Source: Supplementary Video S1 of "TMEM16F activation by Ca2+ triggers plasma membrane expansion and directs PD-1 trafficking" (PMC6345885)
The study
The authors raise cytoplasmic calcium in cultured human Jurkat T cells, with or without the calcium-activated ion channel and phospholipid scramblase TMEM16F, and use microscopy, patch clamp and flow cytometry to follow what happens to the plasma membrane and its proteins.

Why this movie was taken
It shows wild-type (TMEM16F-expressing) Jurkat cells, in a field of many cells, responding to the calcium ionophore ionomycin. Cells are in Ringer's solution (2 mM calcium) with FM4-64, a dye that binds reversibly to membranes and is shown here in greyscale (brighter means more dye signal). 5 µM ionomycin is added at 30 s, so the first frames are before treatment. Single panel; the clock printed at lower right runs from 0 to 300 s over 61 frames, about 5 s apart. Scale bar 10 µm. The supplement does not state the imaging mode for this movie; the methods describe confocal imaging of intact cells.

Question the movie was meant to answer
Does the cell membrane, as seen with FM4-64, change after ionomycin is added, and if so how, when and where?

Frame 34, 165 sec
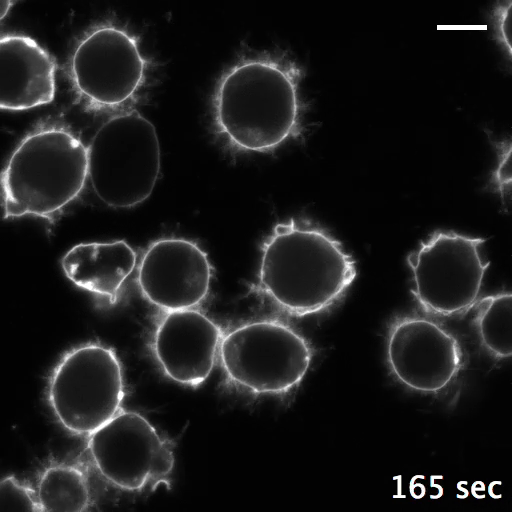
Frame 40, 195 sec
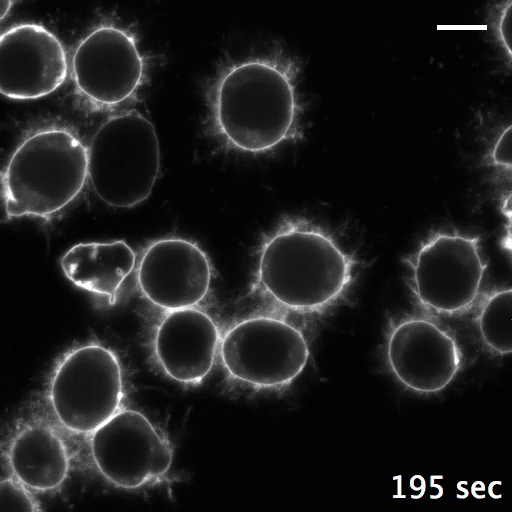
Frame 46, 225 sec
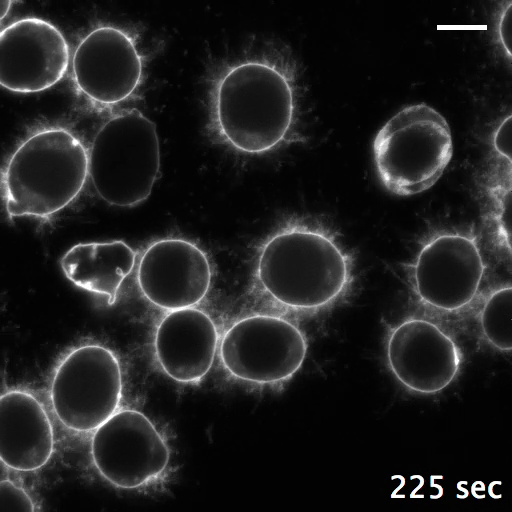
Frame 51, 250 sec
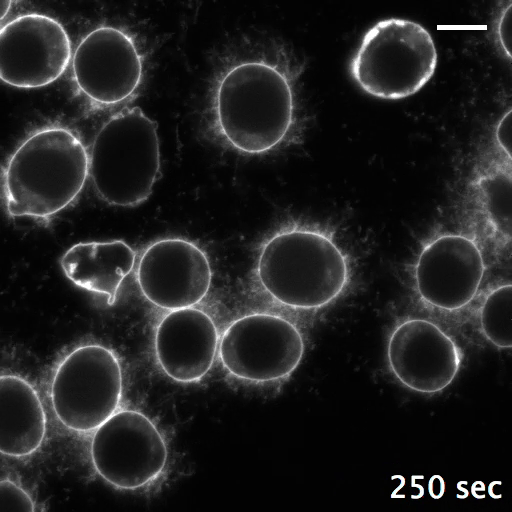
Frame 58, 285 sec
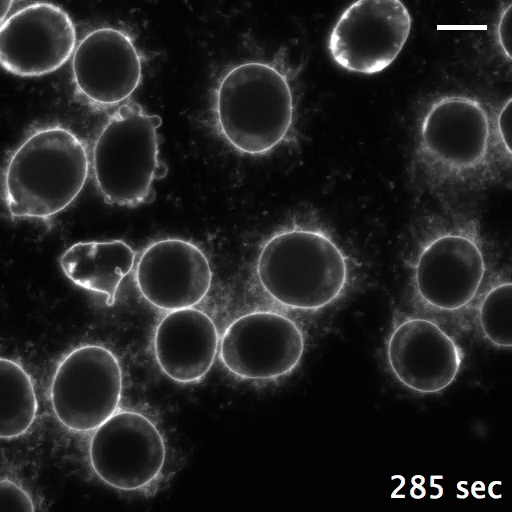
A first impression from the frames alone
A very late responder blebs instead of growing a fine fringe. Seen: this cell stays dim while its touching neighbour responds. It grows a first small bud near 145-150 s, then brightens sharply from about 250 s. Large, thin-walled, dark-centred blebs form at its top, free flank and base while its body cross-section shrinks. Every other settled cell ends with a fine fringe. Inference: low TMEM16F or slow calcium loading could explain the delay. The different shape suggests that reserve membrane, cortical attachment or local pressure decides whether extra surface becomes tubules or blebs. The delay is certain, but this is one cell and the movie ends before its final state.

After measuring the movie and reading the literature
One late T cell blebs before filming ends
One smooth T cell out of twelve responds to a calcium-raising drug about two minutes after most of its neighbours and is covered in round blebs when filming stops; two cells in other movies passed from blebs to fine threads, so this may be an unfinished ordinary response, but the film ends too early to tell.

The deciding test, watching this cell to its end state, cannot be run: the movie ends 40-50 s after its response begins. So the observation is firm and its meaning is not.

What is seen. After ionomycin at 30 s, 11 of 12 settled wild-type Jurkat cells brighten by 30% between 70 and 130 s; the smooth oval cell does so at 250 s, although the cell touching it is half-way up at 99 s. One small hollow bud appears on its free flank at about 135-140 s and stays almost unchanged for 100 s. From about 240 s the rim brightens and hollow blebs swell at top, flank and base, the largest about 3.4 um. At the same time after their own onset, 0 of 11 other cells has such blebs. The body section shrinks by 11-26% depending on contour, with local cell movement leaving the amount uncertain. There are no repeated frames or field jumps.

What it may mean. The reader proposed a different outcome set by low TMEM16F, slow calcium, reserve membrane or cortex. None of these is reported by any signal in the movie. Some evidence favours an ordinary response cut short: the rim gain is 2.41-fold against 2.11-2.71 in 10 others, it is still rising, and both clearly blebbing wild-type cells in other movies went on to threads, one in S6 and one in S9. Other evidence goes against it: none of the 11 neighbours and only 1 of 11 S6 cells passes through clear round blebs, the first bud is long-lived, and shrinkage exceeds that of the others. I put the cut-short reading at about 50%, a cell-specific cortex at 25% and injury at 20%; the dark interior argues only against gross rupture.

Is lateness linked to blebbing? It is not required, since the S6 blebber began at about 90 s. Two intact late S6 cells (195 and 205 s) made no large blebs, but S6 received drug at 50 s, so they are 145-155 s late against 220 s here. A smooth surface is not sufficient: cell D is as smooth and fringes.

In print. The source paper, the nearest one opened, cites this movie for protrusions preceding vesicle shedding and shows ring-like vesicles in Fig 6D; the passages read do not mention this cell. The group's later paper explains surface gain by scramblase-opened reserves. What is left as new is one delayed cell. Filming such cells longer with a viability dye and a calcium or actin marker would settle it.

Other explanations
1. A cell-specific difference in cortex or surface reserve makes this cell bleb (about 25%). FOR: smooth outline, very dark interior without visible puncta before drug, long-lived first bud, no fringe. AGAINST: cell D is as smooth (roughness index 0.27 versus 0.31) and gets spikes and fringe. Untested: no actin or tension readout.
2. A dying or injured cell making necrotic or apoptotic-type blebs (about 20%). FOR: large dark blebs, shrinkage, lone late response. AGAINST: interior dye only 5 to 12 grey levels, at or below the 11-24 of the others, so no gross rupture; S6 and S9 cells bleb without lateness. Untested: no viability dye.
3. Focus or tilt change (under 5% for the blebs). AGAINST: closed rings grow over many frames and one bud is followed from 140 to 300 s. It may contribute to the apparent shrinkage.
4. Causes of the delay alone: low TMEM16F, slow calcium loading, or uneven ionomycin arrival. None can be tested; there is no calcium or TMEM16F signal. A normal fold gain argues weakly against very low TMEM16F; the touching neighbour's response at 99 s argues against poor drug delivery.

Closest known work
PMC6345885 (source, opened): nearest paper. Same cells, drug and movie; expansion, protrusions, shedding, and rounded vesicles in Fig 6D. Left as new: only the description of one delayed cell with large blebs and body shrinkage.
PMC8371123 (opened at matching passages): same group; Jurkat surface expands when TMEM16F opens dynamin-held reserves; no bleb/fringe choice in the returned passages.
PMC3918691 (abstract in a check, opened at passages): ionomycin disrupts actin and releases microparticles from S49 lymphoma cells, greatly reduced in a scramblase-deficient line; bulk release, no single-cell shape.
PMC12595458 (opened at passages): cites a 2025 PNAS paper, 'Loss of lipid asymmetry facilitates plasma membrane blebbing by decreasing membrane lipid packing' (PMC12088411), which I could not open; known to me by title only.
PMC7028084 (abstract only, not opened): reduced Arp2/3 activity makes T cells bleb, without ionomycin.

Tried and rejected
Lateness is necessary for blebbing: rejected, an early S6 cell (onset 90 s) blebs. Lateness is sufficient: not supported by two S6 cells with onset 195 and 205 s, but they are less late after drug (145-155 s) than this cell (220 s), so not excluded for extreme delay. Smoothness is sufficient: cell D is equally smooth and fringes. Weak response: rejected by normal fold gain. The halo (fringe) index was not used for the oval cell (0.303 of rim at the end of) because blebs and neighbours' fringe contaminate it. Cell K was left out of the refit because passing cells overlap it.

